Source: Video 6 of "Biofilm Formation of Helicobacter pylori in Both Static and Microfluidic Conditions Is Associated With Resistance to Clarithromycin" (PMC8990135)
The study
The authors compare clinical H. pylori strains with different antibiotic resistance profiles. They measure biofilm in static plates, then study six strains, chosen from the two extremes of that screen, in a microfluidic system with fluorescence microscopy.

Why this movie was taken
It is one of a set of time-lapses, one per strain, made to measure autoaggregation (cells clustering together) in real time. Live bacteria (about 10^8 CFU/mL at loading) in BHI broth with 2% fetal calf serum sit in a microfluidic plate with the flow switched off, at 37°C in microaerophilic conditions. Green is CFSE, a non-toxic dye used to make the cells visible; it was added about 10 min before filming. No drug is mentioned. Single panel, inverted fluorescence microscope, one picture per minute for 1 h (each picture seems to be repeated about three times in the file). No clock or scale bar is visible. The strain is not labelled: it is 2S, 3M or 2L, by file order perhaps 3M (metronidazole-resistant), but this is unsure.

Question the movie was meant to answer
Without flow, does the arrangement of the bacteria and the share of the field they cover change over one hour, and by how much?

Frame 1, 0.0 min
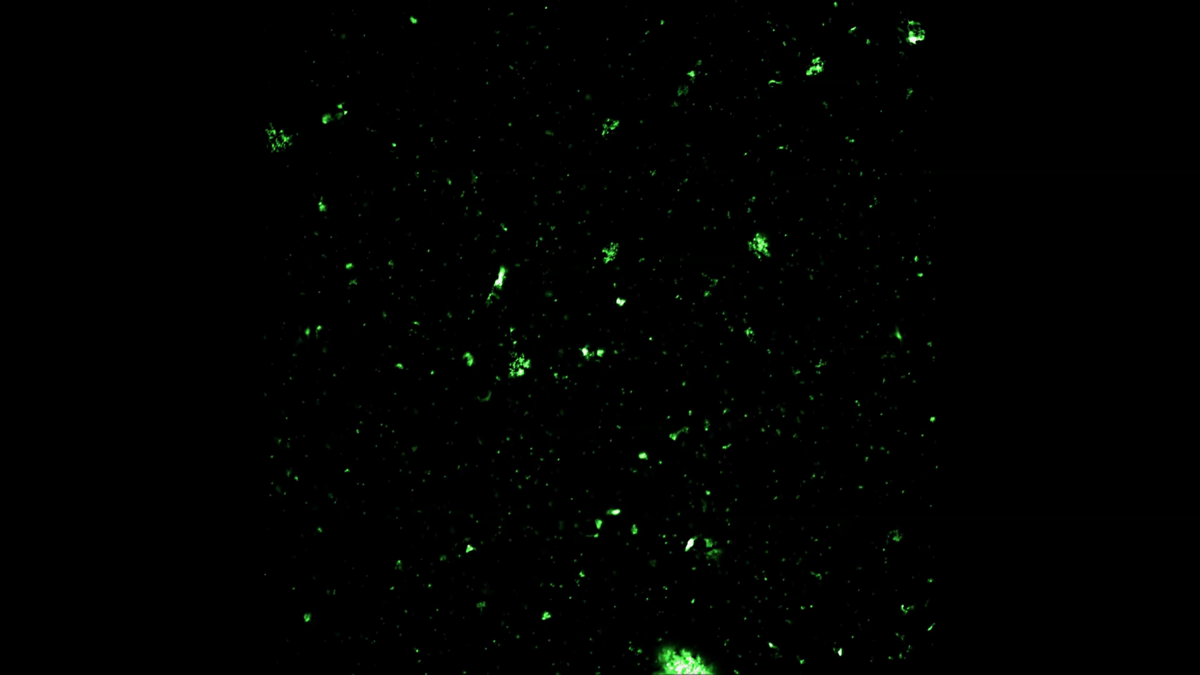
Helicobacter pylori is a flagellated, helical gastric bacterium. In other work on one laboratory strain, its cells aggregate through surface proteins, needing the outer-membrane adhesins AlpA and AlpB but neither flagella nor motility; proteinase K blocks aggregation and DNase does not (PMC13393416). Autoaggregation needs cells to meet, by swimming, settling or Brownian motion, and then to hold on. With flow off, no shear brings cells in or pulls weak contacts apart, so the hour tests the cells' own tendency to cluster. H. pylori usually takes several hours to double, so division should add little; a rise in coverage would more likely come from cells settling into focus, attaching or joining clusters. CFSE becomes fluorescent when esterases cleave it inside cells and then binds their proteins, so it shows where the bacteria are, not whether they are making matrix.

The population starts mostly dispersed but already partly aggregated. Hundreds of small specks, probably single cells or very small groups, lie across a largely empty field. Among them are several loose, granular clusters in which individual points can still be made out, and one much larger, dense aggregate cut off by the field edge. Only one to two percent of the field is lit, and about half of that lit area is in clusters. These clusters probably formed in the inoculum or during loading and staining. Some compact, very bright bodies could be tightly packed cells or stained debris. One frame cannot show which cells are motile or attached.

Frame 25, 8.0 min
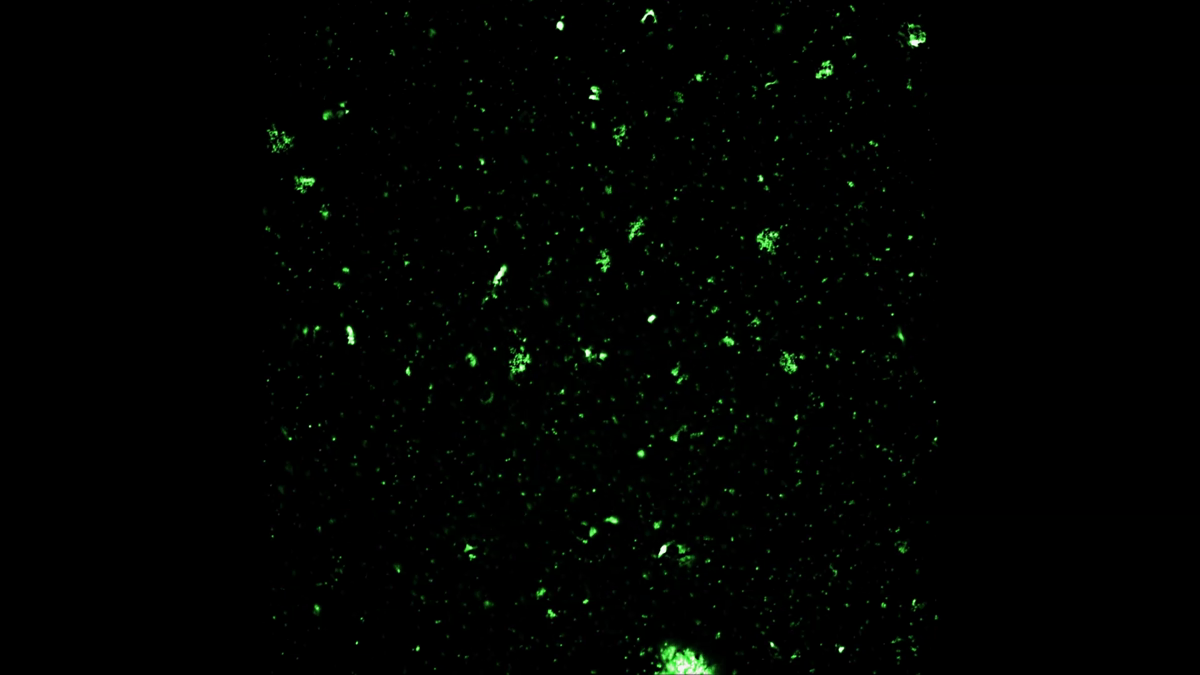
The population is gaining bacteria at the imaged plane mainly by settling, with little sign yet of clustering there. Lit area rises by more than half, to about 2.1% of the field, as specks become more numerous and several granular clusters arrive already assembled. One, in the right half, first shows as a diffuse blur at about 5 min, is a compact bright body at 6 min and opens into distinct points by 8 min, as expected for an aggregate that sinks into focus and then lies down. Clusters fall faster than single cells, and with flow off nothing carries them away. Contacts made earlier, or higher in the liquid, are therefore probably being delivered here; division is too slow to explain this rise, and clusters already present brighten too little for continuing dye uptake to do so.

The older clusters keep roughly their size and granular texture, and none clearly merge. Few specks are found in the same place a minute later, so most dispersed cells are probably unattached. Some clusters hold their place, probably attached to the floor, while others jiggle independently of their neighbours, which fits thermal motion, or flagella of their members, better than a shared current. One very bright body in the lower half instead moves steadily sideways together with the loose cluster beside it; what moves them is unclear. Directed swimming cannot be judged at this sampling.

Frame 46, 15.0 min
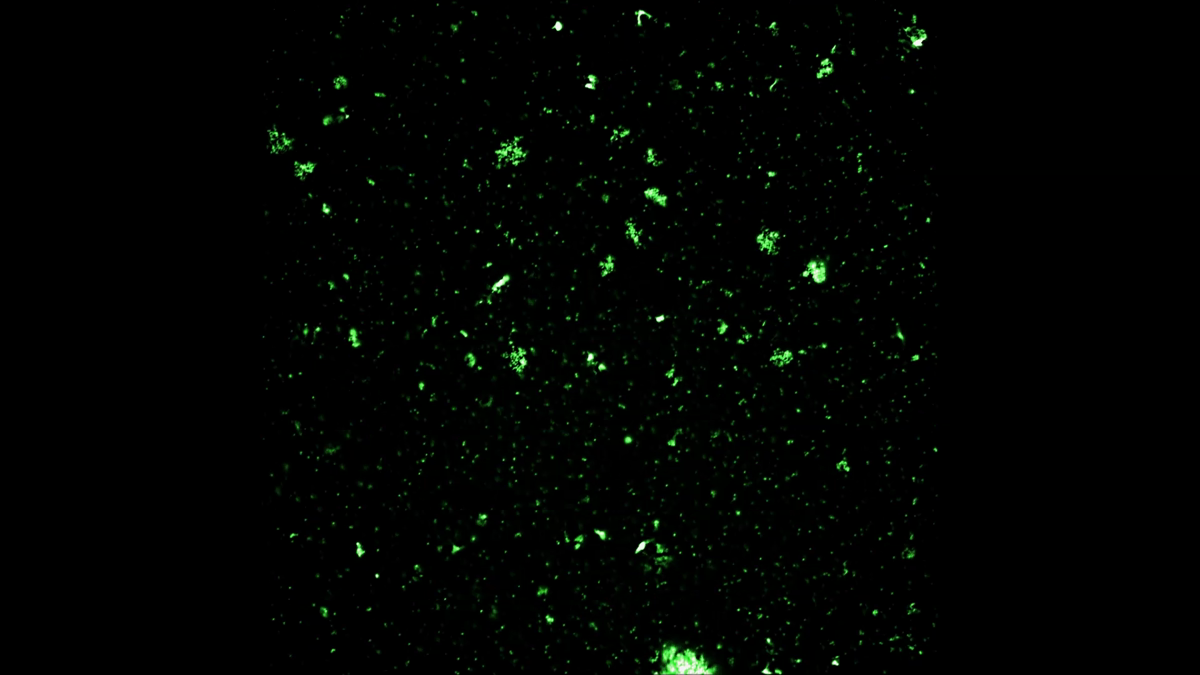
The bacteria at the floor are still gaining clusters mostly from the liquid above rather than building them in place. Three sizeable aggregates land: one is a blur at 11.3 min and a granular cluster by 12.7 min, and two more are blurs at 14 min and sharp by 15 min, the right-hand one unusually dense. Larger aggregates sink faster, so these late arrivals probably started higher up or grew in suspension, perhaps collecting slower cells as they fell; the movie does not show where they formed. Each arrival raises coverage in a step.

Clusters already down neither grow clearly nor merge. Two near the centre lie about one cluster length apart without touching, so their staying separate says little yet about adhesion. One of them slowly swings its long axis by roughly 50 degrees while remaining a coherent group, so its cells hold to each other while its grip on the floor is probably loose or confined to a few points. Its neighbour turns on its own and the two do not move together, which argues against a shared current; thermal rotation, or flagellar beating by its members, fits better, though neither is resolved here. Most surrounding specks remain dispersed.

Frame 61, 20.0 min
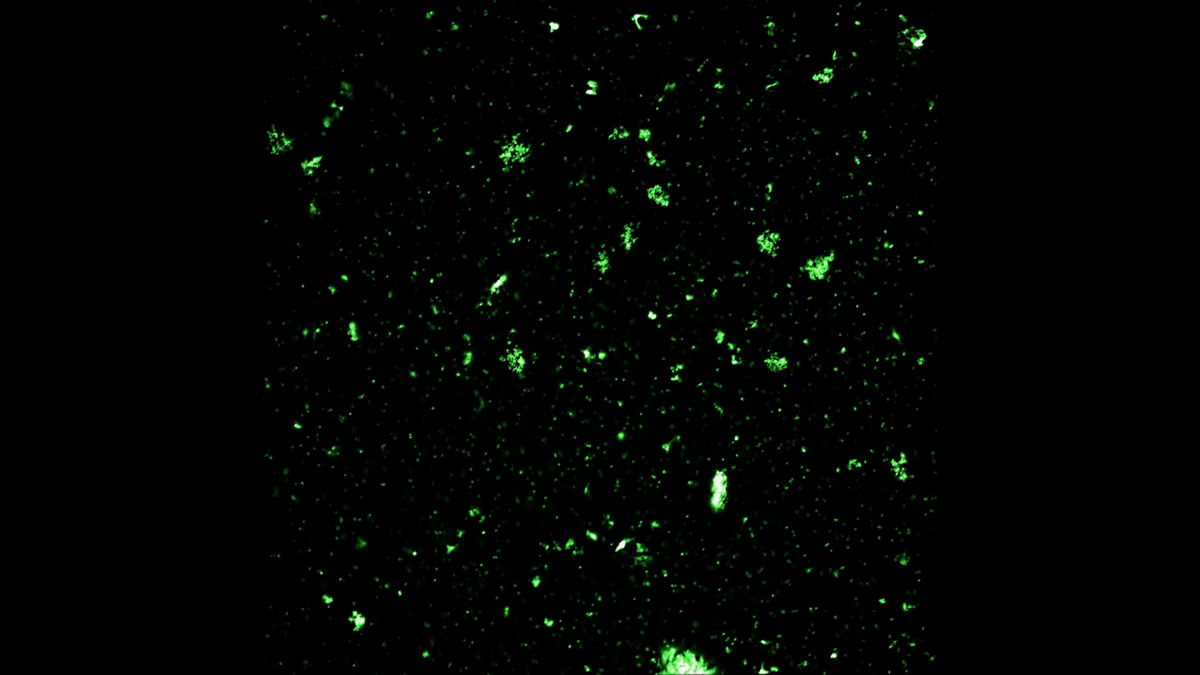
Sedimentation continues to feed the floor with ready-made aggregates, now including a very dense, elongated one that lands in the lower right of centre. It is absent at 18.3 min, a blur at 19.3 min and sharp at 20 min. The specks around it do not converge or thin out, so its cells must have joined elsewhere. Its tight packing probably makes it sink quickly. A looser cluster near the right side came down at about 17 min, and a small compact one at lower left by 19.3 min.

Some recent arrivals rearrange once down. The dense right-hand aggregate that landed near 15 min opens into a broader, granular patch with a short arm, its footprint growing by about a fifth, and a cluster above the central pair opens similarly. They are probably slumping under their own weight, with contacts weak enough to slip but not part, or tipping over from an edge-on landing; better focus could contribute. The central pair drifts slightly closer but never touches, so it does not yet test whether floor clusters stick to each other.

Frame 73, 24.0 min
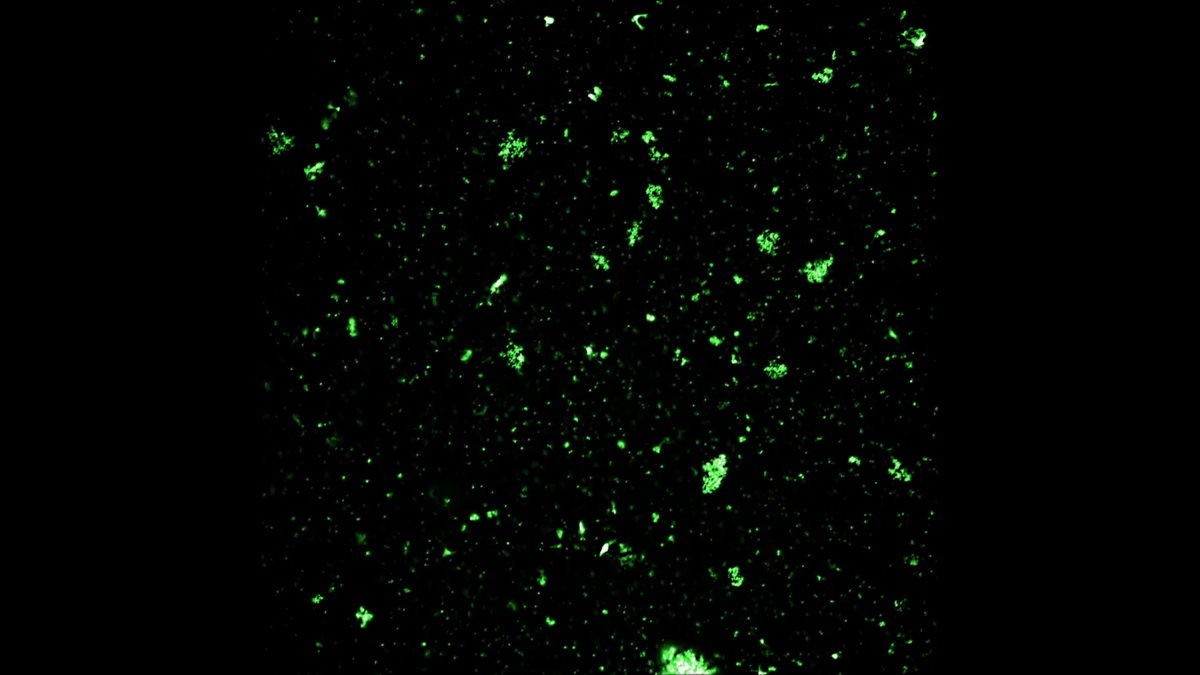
The dense aggregate that landed near 20 min is relaxing into a flatter sheet, which strengthens the idea that arrivals rearrange after touchdown. Between 20 and 23 min it broadens at nearly constant length, tilts and gains almost a fifth in footprint, while its solid bright core breaks up into separate points; by 24 min the change has nearly stopped. Its cells were probably stacked in depth, adding up their CFSE signal, and then slid sideways or toppled as a plate-like group that had landed on its edge. No trail of shed cells appears around it, so contacts seem to yield without breaking. Coverage can therefore rise by spreading alone, with no recruitment or growth.

Delivery from above continues more modestly: a small granular cluster, absent at 22 min, is present below this aggregate by 23.3 min. The central pair remains separate. Just above it, a small group that first appeared only at 20 min has crept toward an older neighbour and now nearly touches it. That may be the start of a merger, though random jostling alone could bring them together.

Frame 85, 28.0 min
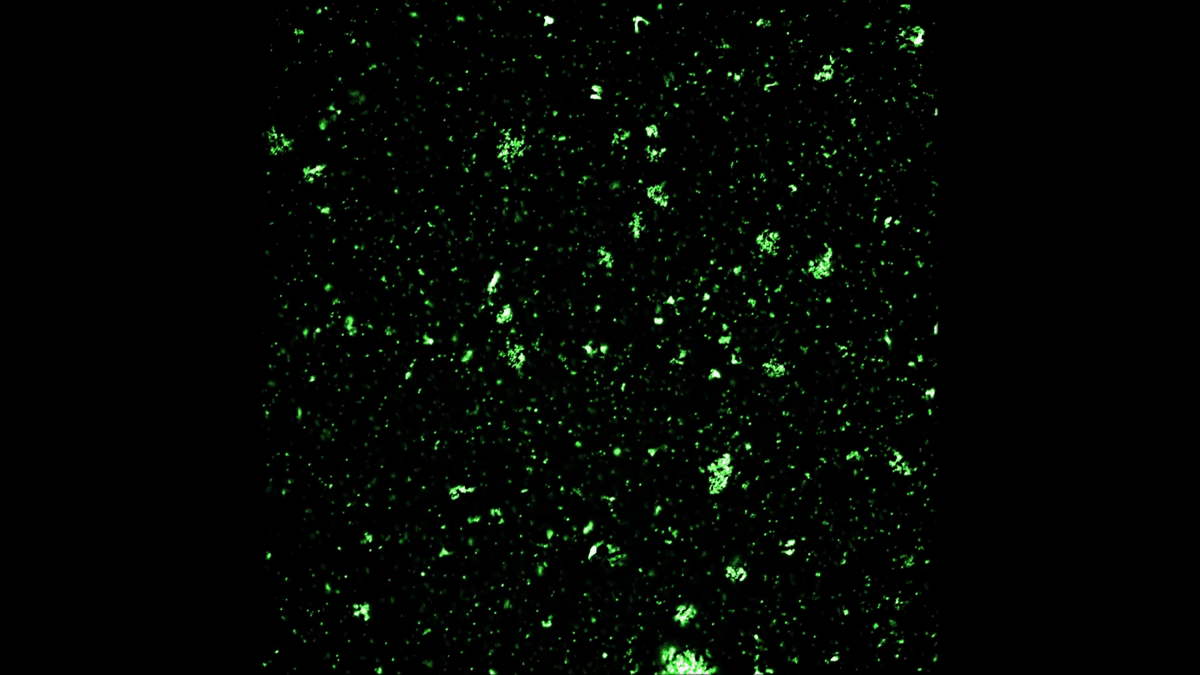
Settling still supplies the floor with aggregates that formed elsewhere. One comes down left of centre, between a compact bright body and an older granular cluster: it is a blur at 26 min and sharp by 27.3 min. Another, lower left of centre, is a rounded blur at 25.3 min and an elongated, granular chain by 26 min, so it probably topples or unfolds on contact. A third appears just above the largest aggregate only at 28 min. The first now lies close to its neighbours without joining them, so landing nearby is not enough for fusion.

Once down, clusters mostly hold together. The right-hand aggregate turns more upright as a unit, and the dense elongated one keeps its outline while its cells separate more clearly. The two small groups that seemed about to merge remain distinct, weakening that suggestion. Specks brighten across the whole field between 27.3 and 28 min, too abruptly for division or recruitment; a focus or exposure shift is likelier, so that rise in coverage should be discounted.

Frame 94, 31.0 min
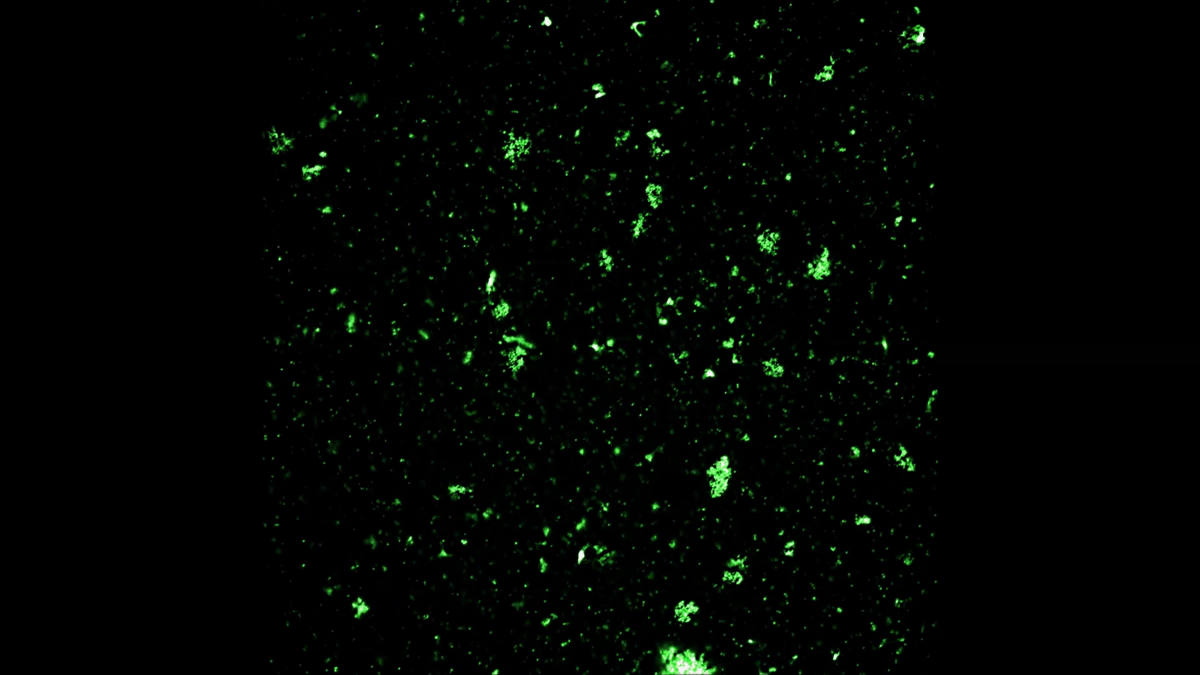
Settling aggregates are now landing against clusters already on the floor, so cluster footprints can grow by stacking ready-made groups. Left of centre, a smooth, curved band, absent at 30 min, lies across the top of an older granular cluster at 31 min. It is probably a sheet of cells seen edge-on and still slightly out of focus, as earlier arrivals were. Whether the two adhere or merely overlap in depth is not yet clear. Up and right of the largest aggregate, a faint blur beside another cluster at 28 min resolves by 30 min into a second granular group next to it. Neighbouring specks do not stream toward either site, so delivery from above still explains this better than swimming or recruitment along the floor.

Older clusters mostly hold together, and the dense elongated one turns slightly more upright. Specks dim, brighten and dim again across the field within three minutes, supporting an imaging fluctuation rather than cells attaching and leaving; coverage compared between single frames is therefore unreliable.

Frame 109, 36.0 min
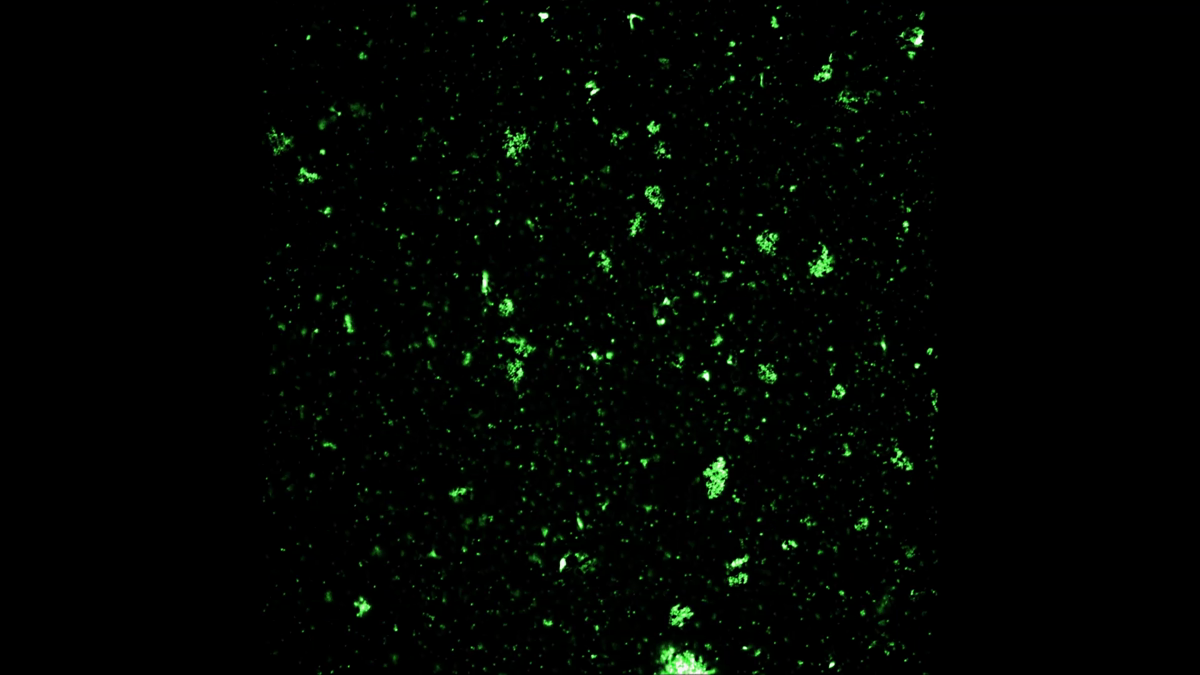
Settling aggregates are still being delivered, and the new evidence argues against quick fusion after contact. The curved band left of centre resolves within a minute into a granular group, supporting the idea that it was a sheet just coming into focus. It then lies beside the older cluster through 36 min, separated by a dark line only a speck or two wide, so my suggestion of stacking was at most a brief contact or an overlap in depth; whether thin links join the two is not visible. The two small groups above the central pair, nearly touching at 31 min, move apart again, making a merger there unlikely. Cells within an aggregate hold together, whereas groups that meet on the floor do not fuse within minutes, perhaps because few adhesins engage where clusters barely touch.

Two more aggregates arrive. One, in the upper right, appears at 32 min and spreads sideways into a loose, wispy patch while its total fluorescence hardly changes, so it is rearranging or lying down rather than gaining cells, and its internal contacts probably slip easily. A small one right of centre is a blur at 33.3 min and compact by 34.3 min. The dense elongated aggregate has nearly stopped rearranging. Specks brighten only transiently at 32 min, another imaging fluctuation.

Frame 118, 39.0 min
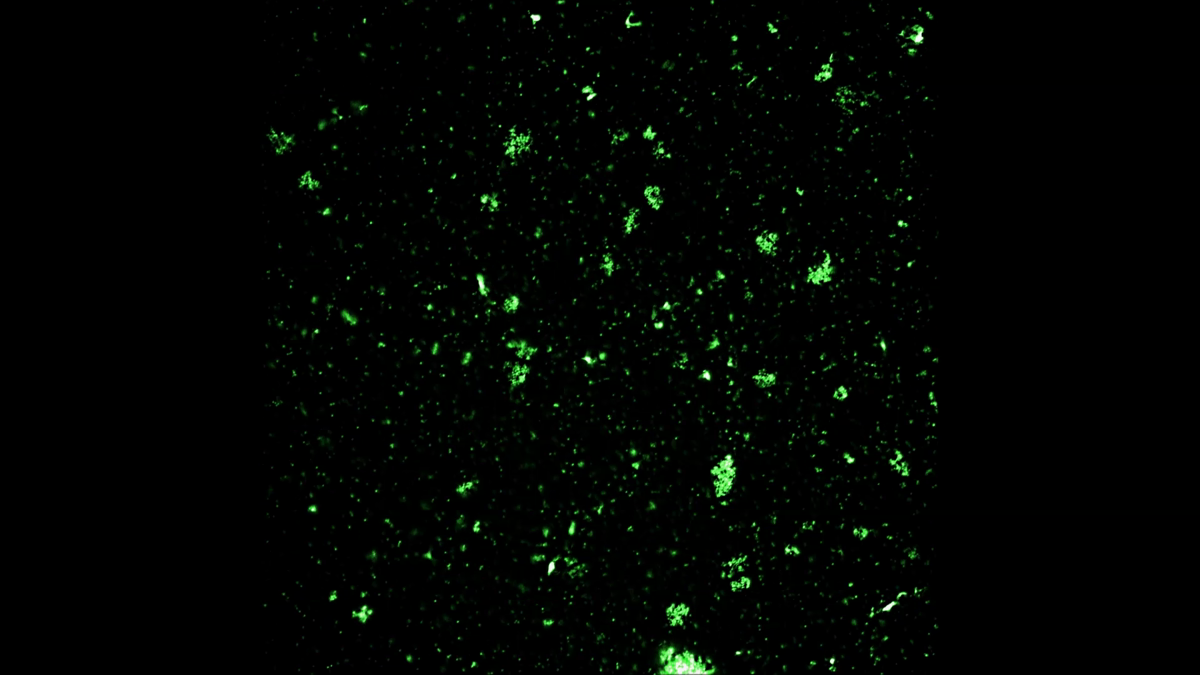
Settling still brings aggregates down, and groups already on the floor change shape rather than recruiting cells. A small granular cluster, absent at 36 min, is present by 38 min between the large upper-left cluster and the compact rod-shaped body below it. At lower right, a faint blur at 36 min becomes a sharp, very bright thread by 37 min. Its smooth, continuous outline differs from the granular clusters, so it could be a tightly packed string of cells or stained debris, and its area should count cautiously toward coverage.

The band in the group below the dense elongated aggregate opens into separate points by 39 min. The same group had looked granular near 31 min before narrowing to a band, so a sheet rocking onto its edge and back explains it better than cells losing contact. A cluster near the left edge shifts its texture but keeps its area, and the wispy upper-right patch spreads only a little further without losing fluorescence. Reversible tilting is thus a real alternative to loosening in this strain. The dense aggregate keeps its outline, so cohesion may still vary between clusters. The central pair stays apart, and the two groups left of centre remain side by side and unfused.

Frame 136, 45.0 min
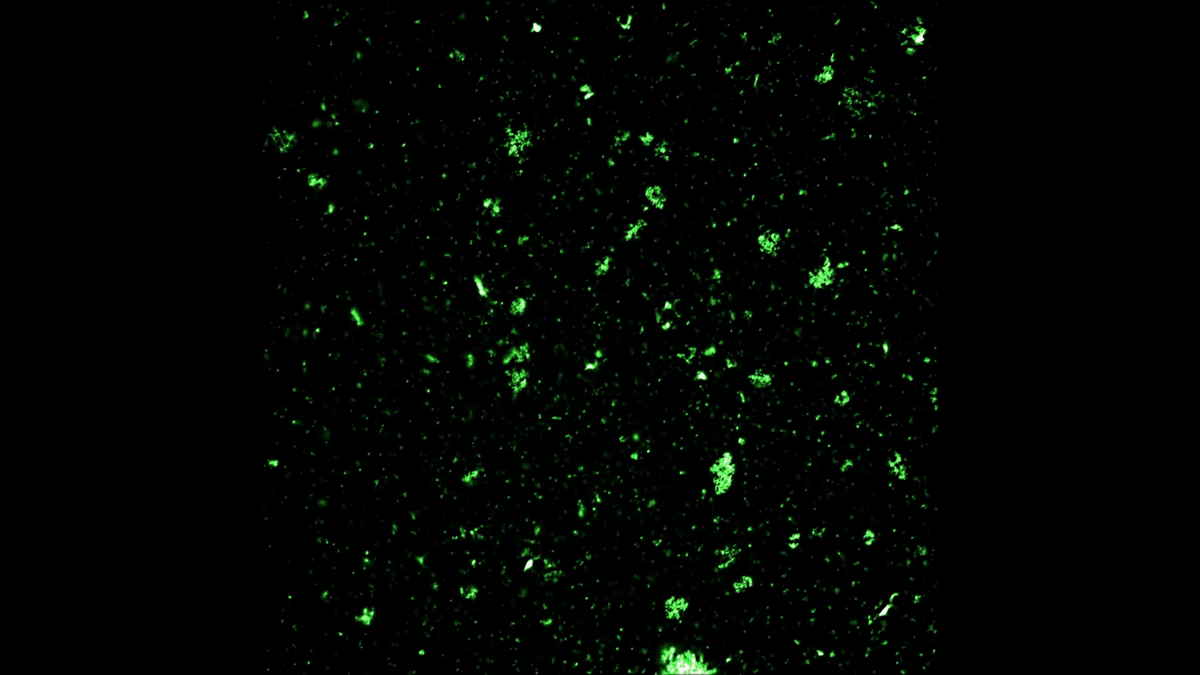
Delivery of clusters from above has slowed to a few small groups, and the floor population now mostly reshuffles without fusing. A small granular cluster appears left of the top centre by 41 min, and another at lower left by 44 min, when a compact body also appears near the left edge. No large aggregate lands; the liquid above may be running out of them, though with so few arrivals chance could explain the lull.

Contacts differ between groups. Below the dense elongated aggregate, the granular upper part moves away from its compact neighbour and leaves a clear gap, so that contact was weak or only apparent. The two groups left of centre instead stay within a speck or two of each other and tend to shift together, so thin links may tether them. A very bright body and the loose cluster beside it also move as a unit: they have crept leftward nearly a quarter of the field's width since 0 min, while neighbours barely drift, so a field-wide current cannot explain it. The wispy upper-right patch stays spread. A small cluster near the left edge shrinks its footprint by about a seventh, through turning onto an edge or tighter packing. The dense aggregate rocks back and forth by roughly 10 degrees without net turning. The central pair remains apart.

